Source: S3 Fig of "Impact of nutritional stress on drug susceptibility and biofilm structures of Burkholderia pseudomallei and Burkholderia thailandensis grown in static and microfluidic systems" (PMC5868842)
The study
The authors grow two related Burkholderia species in full-strength or ten-fold diluted modified Vogel and Bonner's medium (MVBM, 0.1×MVBM), with or without antibiotics used against melioidosis, and examine susceptibility and biofilms under static and flow conditions.

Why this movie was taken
It is the antibiotic-free control in diluted medium (0.1×MVBM), to be compared with full-strength medium and with channels given ceftazidime from 8 h. B. thailandensis strain E264 was left to adhere in a BioFlux microfluidic channel for 2 h without flow, then fresh medium was flowed at 0.5 dyn/cm2 at 37 °C. Single-panel automated bright-field microscopy, 200× magnification, no fluorescent marker; one image every 10 min. The printed clock (hours:minutes) runs from 08:00 to 24:00, counted over the 24 h experiment. No scale bar is visible in the frames shown.

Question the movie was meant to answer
How do the shape, number and arrangement of the bacteria on the channel surface behave over time in diluted medium under flow without antibiotic?

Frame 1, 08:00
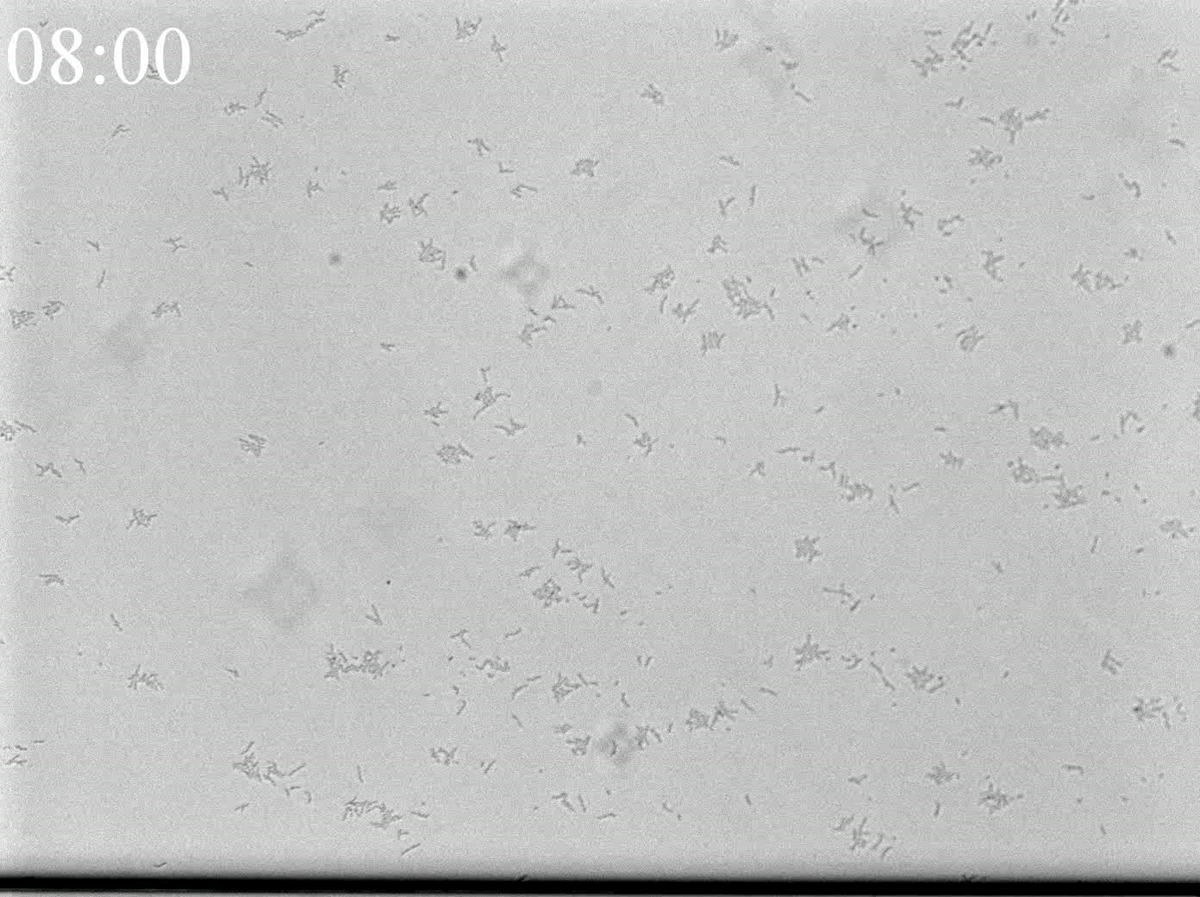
Burkholderia thailandensis E264, a Gram-negative rod, is colonising the wall of a flow channel. In surface-living bacteria generally, flagella bring cells to a surface, and pili, adhesins and later secreted polysaccharide hold them there. Attached cells then elongate and divide, and daughters either stay beside their sisters, building a microcolony, or leave with the current. Flow constantly renews the tenfold-diluted nutrients while carrying away waste, secreted signals and loosely held cells, so surface cover reflects division and attachment minus detachment. This channel sets the drug-free baseline. Ceftazidime blocks septum formation by inhibiting PBP3 and often makes rods filament, so normal cell length and division here matter for the comparison.

At 08:00 the population is at an early, sparse stage. Short rods sit singly, in end-to-end or V-shaped pairs, and in flat clusters of roughly five to twenty cells, with most of the surface still bare. The clusters are probably mainly clonal, since sisters bent at a shared septum look like recent divisions, though cells that landed together could contribute. Individual rods remain resolvable, so there is no thick biofilm yet, and no long filaments stand out. Small dots may be rods attached by one pole or debris. Unstained matrix would be invisible, and viability cannot be judged.

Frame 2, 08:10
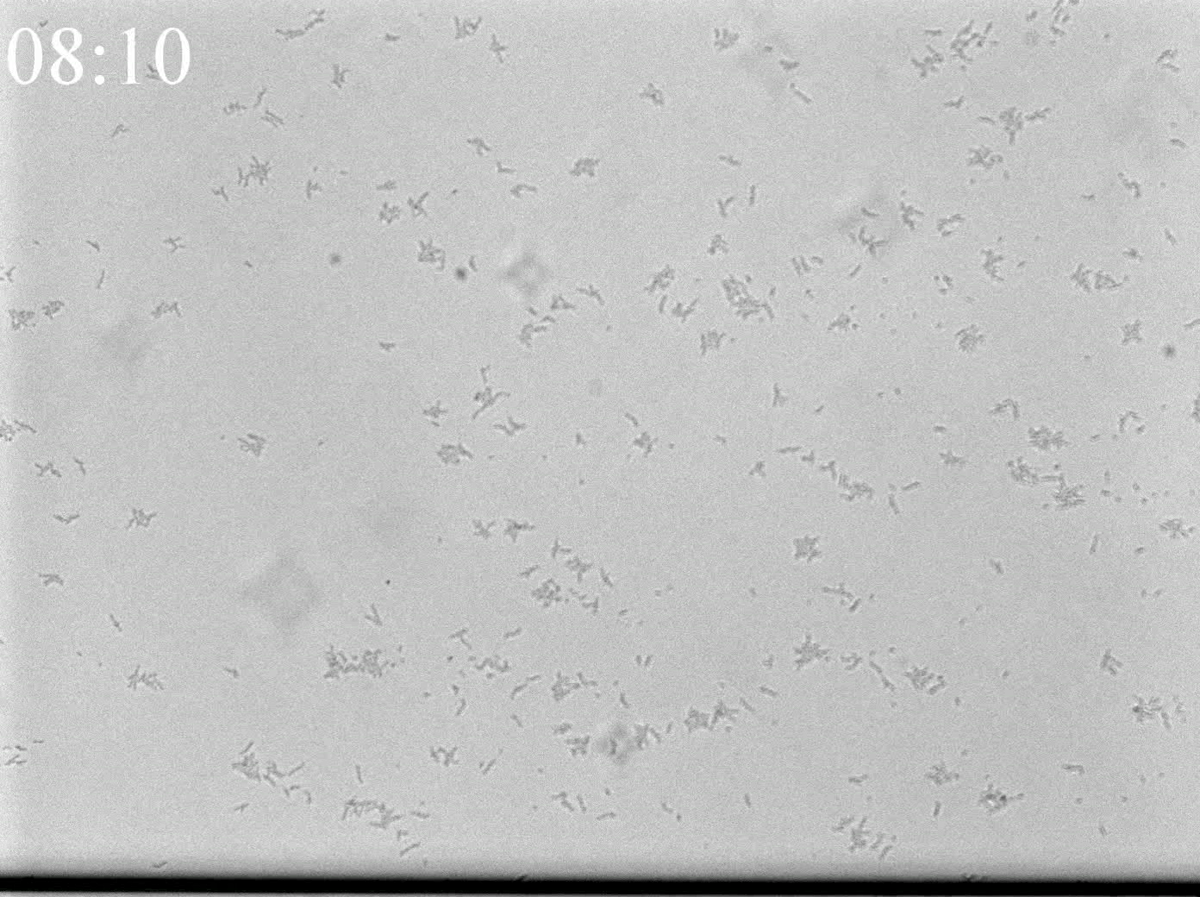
The attached bacteria keep their places against the flow: nearly every rod, bent pair and cluster from 08:00 is still where it was, with almost the same arrangement. Their adhesion is therefore strong enough to resist this shear for ten minutes, and there is no sign of cells crawling across the surface or of clusters merging. Ten minutes is probably only a fraction of a division cycle in this diluted medium, so little growth is expected. A few clusters look slightly fuller, which would fit elongation, but focus has shifted a little and thickens cell outlines, so I would not count divisions yet.

The less stable part of the population is the small, dot-like cells. Several appear in new places, including near the paired clusters toward the downstream or upstream side (flow direction is not evident), while others are lost. These are probably loosely held or pole-attached cells exchanging with the passing medium, though rods tipping up or down could look the same.

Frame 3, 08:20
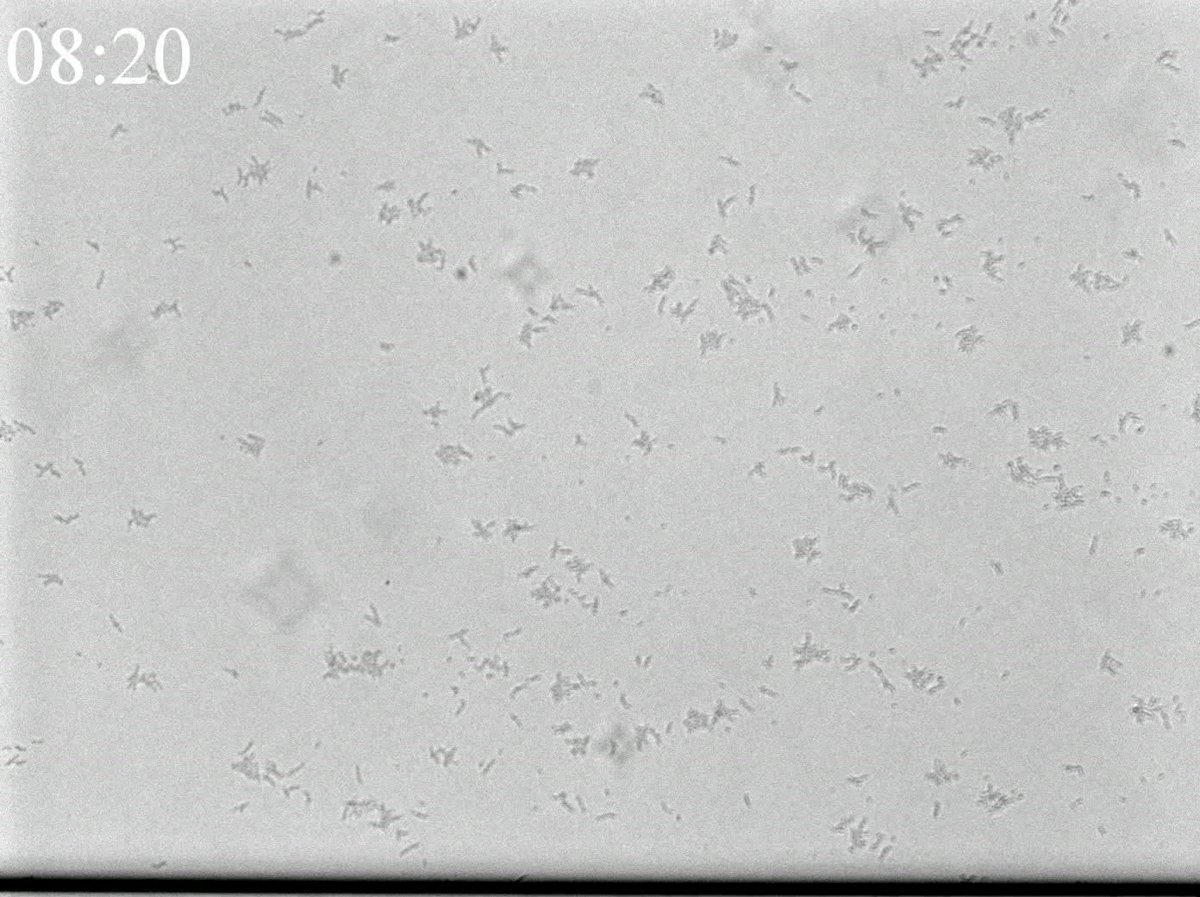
The colonists are still holding their ground, and twenty minutes into the movie neither growth nor detachment has clearly changed the established groups. Rods, V-shaped pairs and clusters occupy the same sites, including the stepped chain of small groups and the paired clusters joined by a bridging rod, so the flow is neither stripping nor rolling them. Some rods within clusters look differently tilted or packed, which could reflect elongating sisters pushing on one another, but focus also alters these outlines and I cannot identify a completed division. Cells remain short, with no filamentation.

My earlier suggestion that the dot-like cells are mainly a loosely held, exchanging fraction now looks too strong: more than four fifths keep their positions from 08:10. They are more probably rods anchored by one pole and seen end-on, or stuck debris. A few newcomers do appear, including two on the bare wall to one side of a five-rod star-shaped group, so single cells are probably starting to settle. Ten minutes is too short to estimate a rate.

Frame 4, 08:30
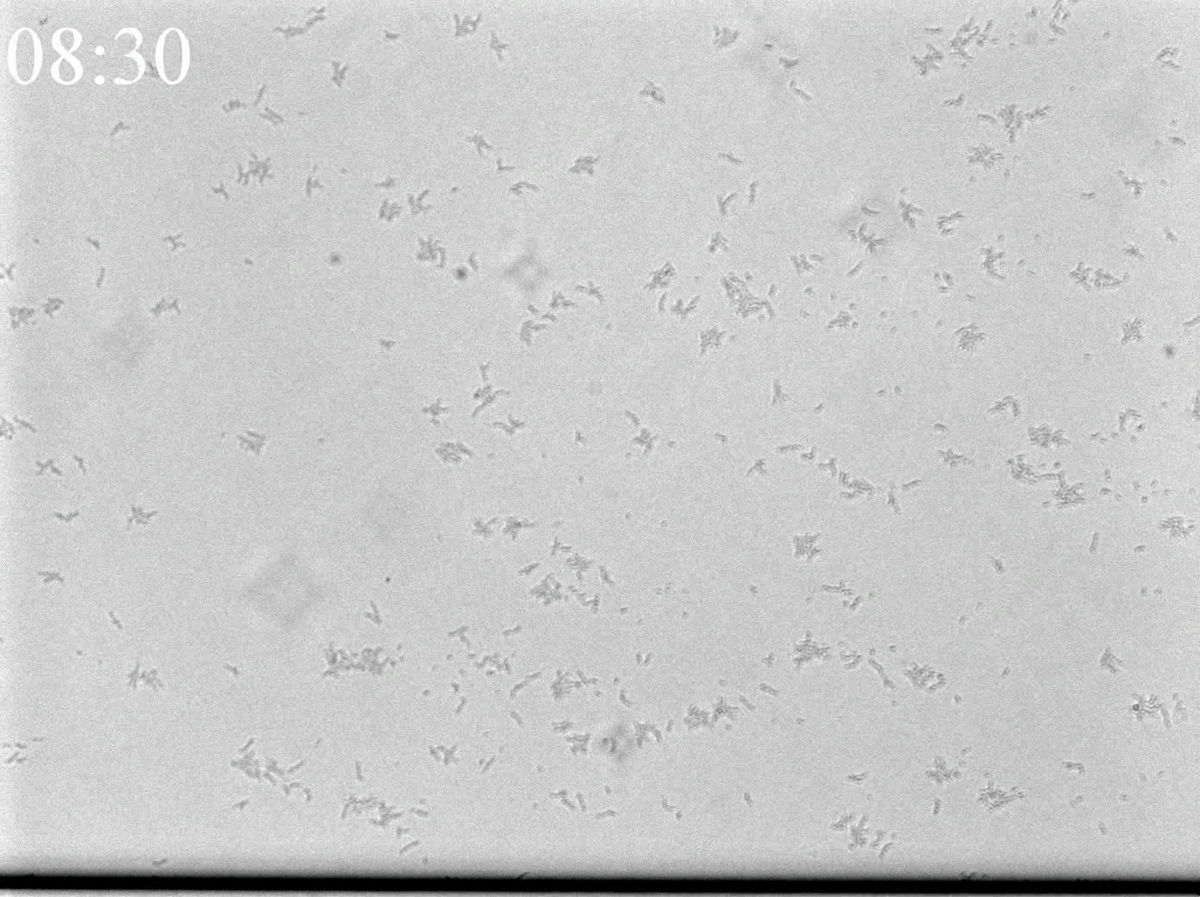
The founder groups of *B. thailandensis* stay quiet while the first single cells add themselves to the wall between them. Single rods, V-shaped pairs and the larger ragged microcolony can all be matched one to one with 08:20, and their footprints have not measurably grown. Around them, however, small dot-like cells become slightly more numerous, by about a tenth over these ten minutes, including newcomers on open wall and just beside the star-shaped group. Image sharpness is nearly unchanged since 08:20, so focus is unlikely to explain them all. They may be daughters released nearby or cells drifting in, which single images cannot separate.

Half an hour without any cluster being lost or displaced suggests that the cells' adhesive contacts, whose molecular basis is invisible here, comfortably withstand this shear. The persistence of most dots further supports their being fixed to the wall.

Some rods in the pairs and small groups appear slightly more separated or sharply kinked, as expected when sisters elongate and pivot at a septum, but the change is no larger than the focus variation, so I count no division. Cells stay short, with no sign of blocked septation.

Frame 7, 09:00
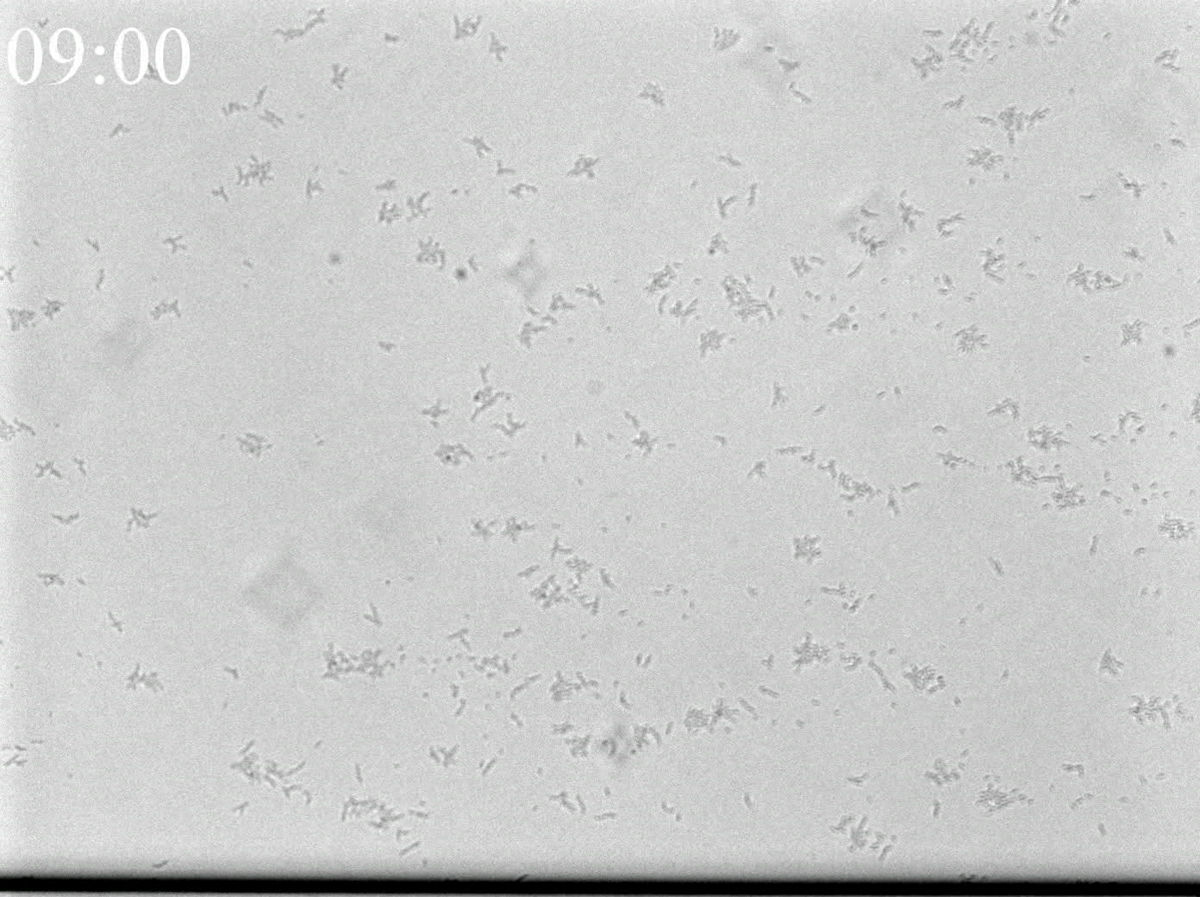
The anchored clusters persist while single cells keep joining the wall around them. Rods, bent pairs and microcolonies keep their sites and almost the same footprint, so half an hour brings no clear growth of the surface-spread groups and no filamentation. The small dot-like cells, by contrast, increase steadily, by about a quarter since 08:30. By 08:50 some have settled beside a compact cluster and in the gap between the long ragged microcolony and its neighbour, and they are still there at 09:00, which makes focus flicker less likely. Some dots are lost in each interval, so the gain is net of a slower exchange.

Several dots lie to one side of clusters, in rows roughly parallel to the channel wall. Daughters may be shed and recaptured just downstream, but cells arriving from the medium could also settle there, and the flow direction remains unproven. A dark spot emerging within the compact cluster is probably a rod tipping upright, perhaps through crowding, while a similar spot in another cluster has faded since the start. Its cell may have lain down or detached.

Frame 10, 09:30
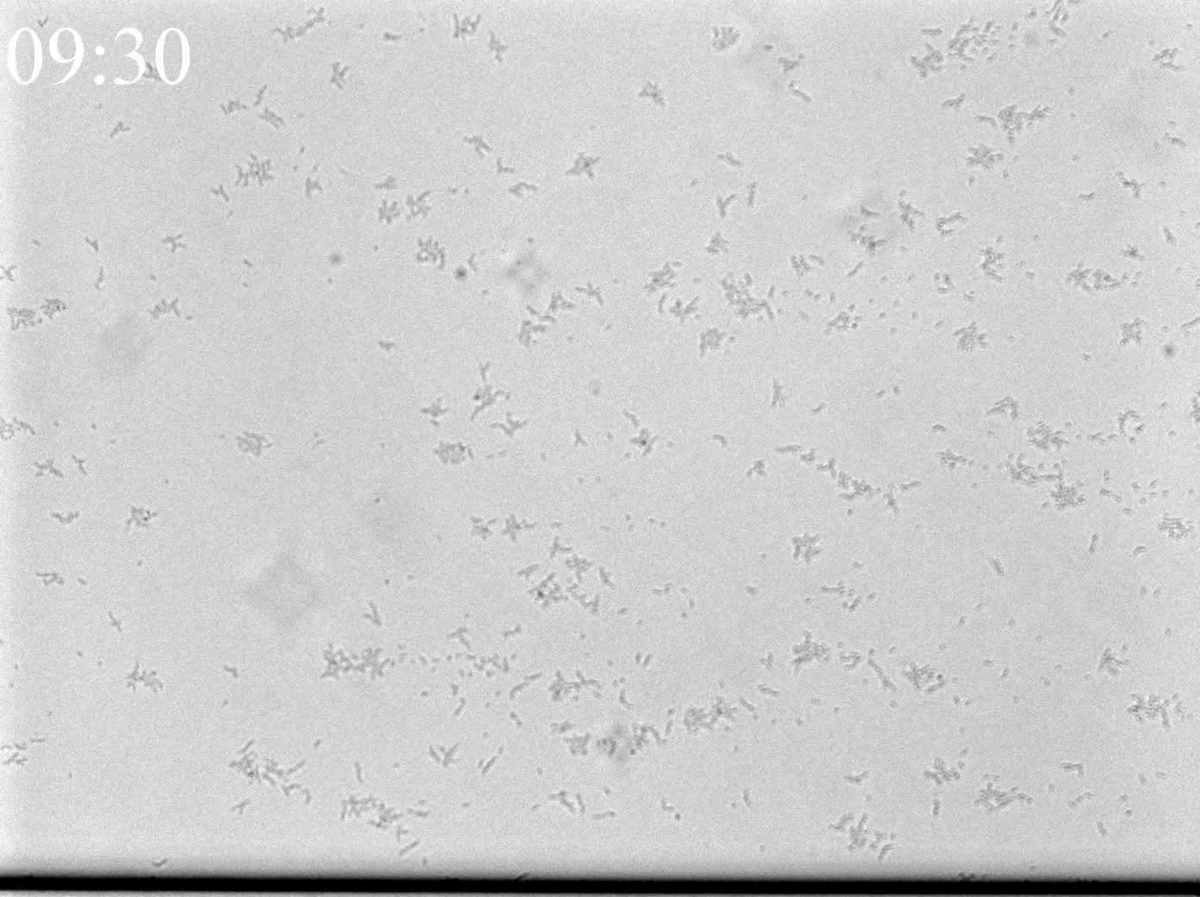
The microcolonies still hold their sites, while the surface gains individual cells. Over this half hour, small dot-like cells appear on bare wall in the sparse side of the field and near the five-rod star-shaped group, and their number again rises by about a quarter. Most are still there at 09:30, so they have probably attached rather than been caught drifting past. Several lie well away from any cluster, which suggests cells delivered by the medium, perhaps daughters shed elsewhere and recaptured.

The founder groups now cover slightly more wall than at 08:30, by under a tenth, as expected if their rods are elongating, although focus could account for part of so small a change. After ninety minutes, either division in this lean medium is slow or many daughters leave with the flow. These images cannot separate the two.

The dark spots are less fleeting than single frames suggest. The compact cluster's spot persists and darkens sharply by 09:30, and another, in a small group, has stood out since 09:20. These are probably cells held by one pole and standing up from the wall. Others fade, so cells also lie down or lose their upper part. Cells stay short, with no filamentation.

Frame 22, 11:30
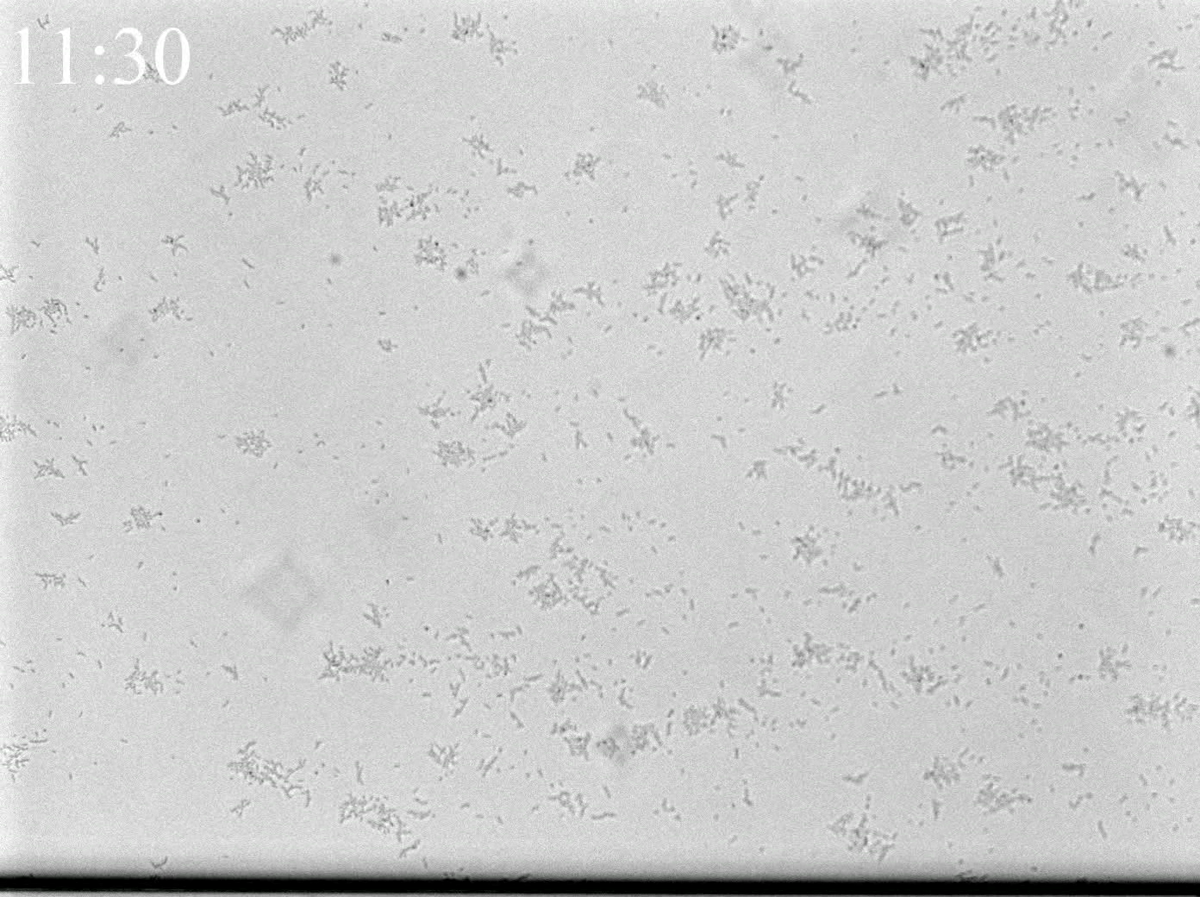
The population now expands mainly by scattering short individuals over bare wall, while its small founder groups also grow. Over two hours the scattered single cells more than double, from roughly 300 to 700 in the field, and most newcomers remain once they appear, so they have attached. Small groups enlarge too, covering about a fifth more wall, and some bent pairs become branched clusters of several rods, which shows that cells are dividing in this lean medium. The larger microcolonies gain less, as expected if more of their daughters leave.

The newcomers gather repeatedly on the same side of their neighbours, for example beyond the long ragged microcolony and beside the small clusters in the sparse region. Around the larger founders, that side carries about twice the cover of the opposite side. This favours daughters being released and recaptured downstream, so the earlier choice between slow division and daughter loss now leans towards loss, though cells drifting in from elsewhere in the channel could add to it.

The newcomers are shorter than many founding rods, as expected if division outpaces elongation, although tilt also shortens outlines. Some isolated founders, such as one V-shaped pair, remain essentially unchanged, so growth is uneven. In *E. coli*, flow can push some attached cells into growth arrest with stronger adhesion (PMC11263347); whether that happens here is unknown. No filaments appear.

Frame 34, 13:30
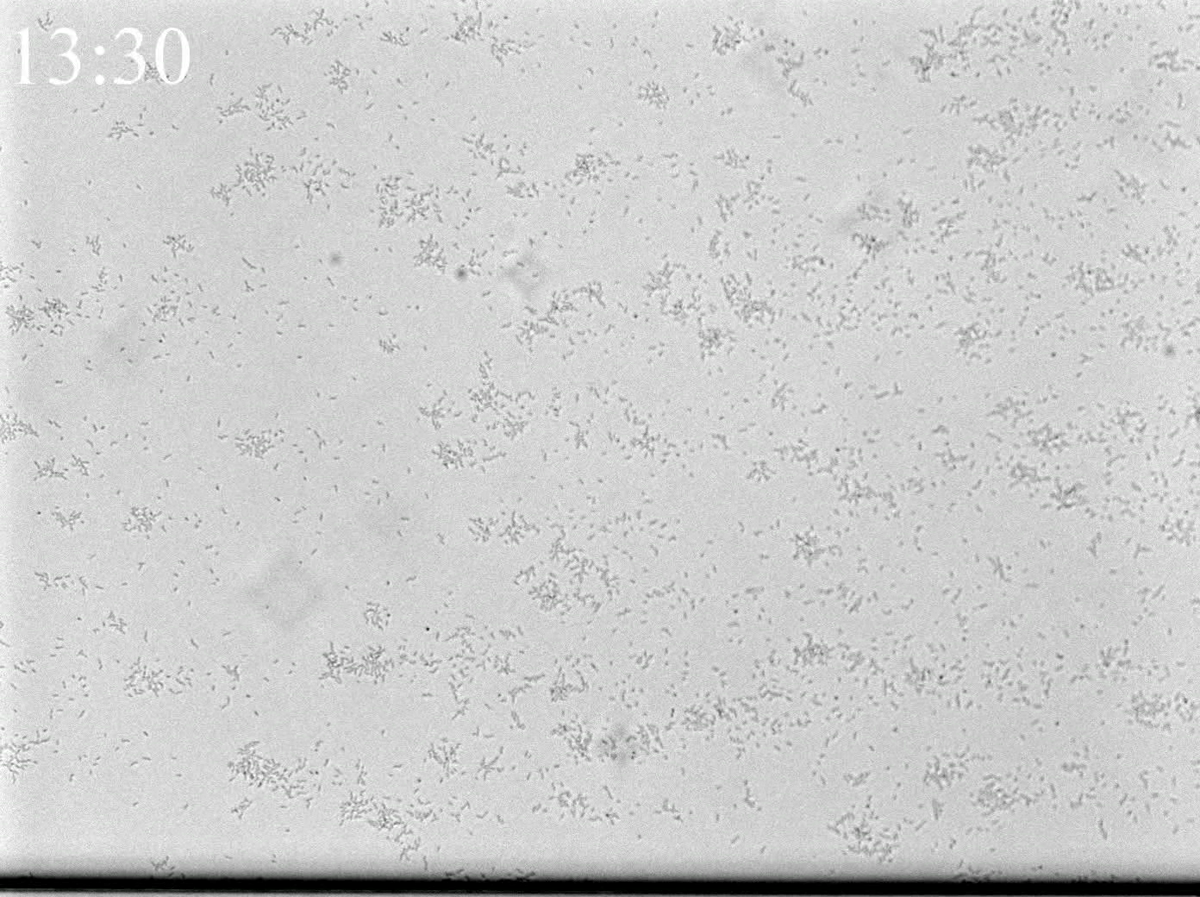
The population keeps shifting from compact founders to a dispersed layer of short single cells. Scattered cells roughly double again between 11:30 and 13:30, as they did in the two hours before, without a burst. A constant proportional rise is what division, with settlers in turn producing more settlers, would give; the net doubling time on the wall is a little under two hours. The new cells now reach the sparse region too, but remain denser on the side toward which the trails beyond clusters point. That gradient would fit daughters released upstream and recaptured further along, strengthening the case for shedding.

The clusters keep their sites, but some are loosening: the stepped chain and its branched neighbour now look less like continuous chains and more like separate short rods. Sisters are probably completing septation and letting go; gradually sharper focus also helps separate them. Septation is evidently not blocked, as no filaments appear.

One dark spot gives a closer view of shedding. A cell settles beside the stepped chain at 12:10 and darkens until 13:10. At 13:20 its darkness falls by half in one step, but a paler dot stays on the same spot. A rod held upright by one pole, lengthening and then losing its upper daughter to the flow, would look like this. Neighbouring cells do not fade together, which argues against focus, though a partial tilt cannot be excluded.

